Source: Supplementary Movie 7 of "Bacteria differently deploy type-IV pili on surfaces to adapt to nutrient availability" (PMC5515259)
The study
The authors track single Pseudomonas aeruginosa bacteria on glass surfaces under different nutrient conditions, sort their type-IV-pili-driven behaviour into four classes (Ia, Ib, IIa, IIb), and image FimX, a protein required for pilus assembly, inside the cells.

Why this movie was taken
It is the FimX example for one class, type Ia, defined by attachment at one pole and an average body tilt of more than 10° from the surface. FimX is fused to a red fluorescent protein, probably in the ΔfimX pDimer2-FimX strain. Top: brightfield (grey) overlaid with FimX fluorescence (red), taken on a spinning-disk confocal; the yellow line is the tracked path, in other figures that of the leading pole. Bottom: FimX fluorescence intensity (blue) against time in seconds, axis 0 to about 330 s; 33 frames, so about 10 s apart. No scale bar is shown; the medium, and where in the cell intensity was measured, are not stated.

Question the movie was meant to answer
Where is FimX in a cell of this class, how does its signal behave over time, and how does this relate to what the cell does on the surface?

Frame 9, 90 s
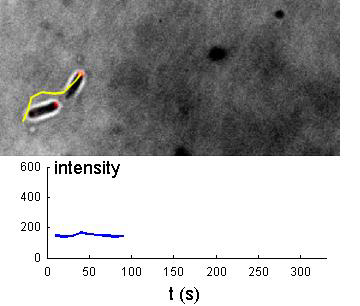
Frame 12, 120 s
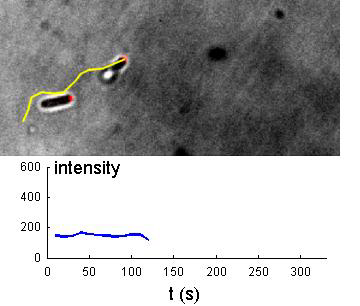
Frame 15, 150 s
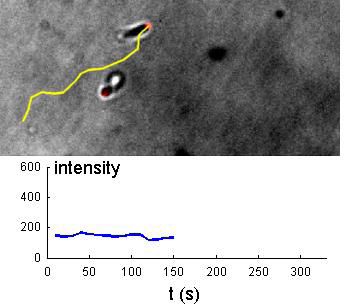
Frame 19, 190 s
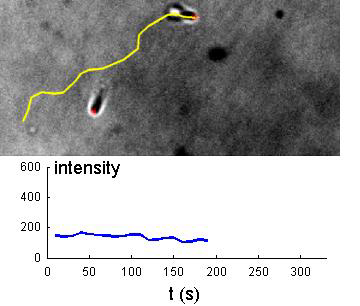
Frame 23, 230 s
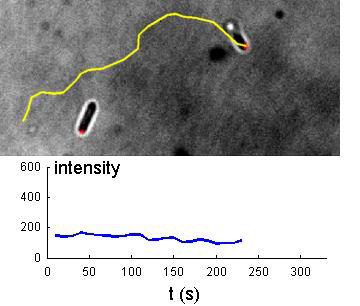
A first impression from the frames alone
The three largest FimX drops fall in the same 10-s intervals as the three largest leading-pole steps, or nearly so. The frames show FimX falling at 110-120, 150-160 and 190-200 s, and by eye the leading pole makes its longest jumps in these same intervals; 210-220 s is a comparably long step without a further drop. Inference: a burst of retraction could coincide with FimX leaving the pole as assembly gives way to retraction, which is the reverse of the simple expectation that more FimX means more travel. The dull alternatives are strong: motion blur during exposure, a measurement region lagging a fast pole, or defocus, since two of the three jumps accompany rearing. The match was noticed after the fact in one cell.

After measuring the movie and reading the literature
FimX dips and pole jumps coincide, once
In one crawling bacterium, three of the three largest dips in a pilus-assembly protein's signal fall in intervals with top-four pole jumps, but two other cells did not robustly repeat the link and its cause is untested.

What cannot be tested comes first: the movie gives no raw fluorescence, no definition of where intensity was measured, no pili and only one type Ia cell. Cause is therefore untested.

What is seen is simple. A bacterium crawls with one pole on the glass while its body lifts and settles. On the plotted trace, 3 of the 3 largest FimX drops (33, 27 and 19 units at 110-120, 150-160 and 190-200 s) fall in intervals holding the first, second and fourth longest of 32 pole steps. The third-longest, at 210-220 s, is a virtual tie and has no drop, as the first reader said.

How strong is it? Across all intervals the rank correlation is -0.42, and 0 of 31 circular shifts match it (1 of 31 by red position). Without the three intervals it is -0.23 and not significant. The pattern was chosen after the fact, in one cell.

It repeats robustly in 0 of 2 testable movies. The bipolar crawler of movie 8 shows nothing. The wiggling cell of movie 9 gave -0.31 when I tracked the red spot, but +0.23 when I tracked the brightfield pole; the step measures hardly agree there. These are other motility classes: movie 8's cell looks flat in every sampled frame, so neither movie tests a rearing cell.

I first favoured rearing as the cause. Two drops coincide with visible lifting, and intensity uses contours from separately acquired brightfield images. But my rearing code was assigned knowing the dips. An independent measure, projected body length, finds the upright frames at 130 and 160 s yet does not track intensity change (rho 0.03), shortens in only 1 of 3 drops, and leaves step as the predictor (t=-4.0). Rearing thus stays possible but unshown. Blur is unlikely with 200 ms exposures and no rebound in the next frame; a lagging region is weakly disfavoured. Against a true loss of FimX, the display overlay does not fall at the largest drop, though it is a poor proxy.

The source paper plots this trace in Figure 2a and relates FimX to velocity only between cells (Figure 4); its model ties retraction probability to local FimX. The nearest study opened, PMC5595344, followed the same reporter every 20 s and saw FimX return to the leading pole when movement resumed, the opposite direction.

I conclude that the coincidence is real in the plot of one cell, that FimX release during retraction is not supported, and that chance is the likeliest single account (about 45%), with a measurement effect next (about 35%). What remains new is a three-event coincidence, worth a check on many type Ia tracks with a control fluorophore and little more.

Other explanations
1. Measurement effect of rearing or focus, about 35%. For: bodies visibly lift at 110-120 and 150-160 s; contours come from brightfield and intensity from separately switched confocal images; rearing coded by eye contributes (t=-2.3), though I coded it knowing the dips. Against, and stronger: independently measured projected length does not track intensity change (rho 0.03, p=0.90, 80 s on; regression t=0.3), and shortens in only 1 of 3 drops (-0.9, -12.0, -0.2 px), although it does find the upright frames at 130 and 160 s. Level vs length is weak (0.28, p=0.16). Bright-spot and dark-length proxies are also null. Drop 3 has the cell reared in both frames; in intervals without new rearing step still correlates (-0.39, p=0.04, n=28). So rearing is possible, not shown.
2. Real FimX loss during a retraction burst, about 10%. For: ordered drops; signal stays low in the next frame. Against: the 210-220 s step; overlay at the largest drop; no robust repeat; pili unseen at 10 s sampling.
3. Field-wide focus or lamp dip, about 5%: neighbour overlay rises at 110-120 s but falls at 150-160 and 190-200 s; it becomes bipolar at 200 s, so it is a poor control.
4. Motion blur, about 2%: exposure 200 ms, about 0.5 px at the average speed; no rebound next frame (122.7 to 126.4, 111.5 to 111.7, 99.8 to 100.9). A burst caught in exposure is not excluded.
5. Lagging region, about 3%: spot-to-path offset does not grow with step (-0.23, p=0.24), a weak test as the path may be drawn from fluorescence.

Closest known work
PMC5595344 (opened, passages read; figure not viewed): tdimer2-FimX in twitching P. aeruginosa every 20 s; Fig 1D-E plots leading and lagging pole intensity against moving or paused. FimX becomes bipolar in pauses and re-accumulates at the leading pole on moving. Same reporter and time-resolved; differs in testing move vs pause, and points the other way.
PMC5515259 (source, opened): same cell and trace, no step analysis found.
PMC8389850 (opened, passages): X. citri FimX, PilZ, PilB at leading poles; no step comparison in those passages.
PMC12533971 (opened, passages): with FimX the extension rate is higher and the retraction rate not; no step vs polar FimX test in those passages.
Left as new: only a three-event coincidence of dips with long steps in one cell.

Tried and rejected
- My first preferred account, tilt geometry: lowered after projected length failed to track intensity changes.
- Motion blur: exposure short, no rebound.
- Region lag: offset does not grow with step.
- Movie 9 apparent repeat by red centroid (p=0.004): brightfield steps give the opposite sign.
- Movie 8 and 9 symmetry parameter vs step: null.
- Neighbour cell as control: noisy, becomes bipolar.
- Lag analysis: positive rho at +2 and -2 frames (0.44, 0.35), not pursued.

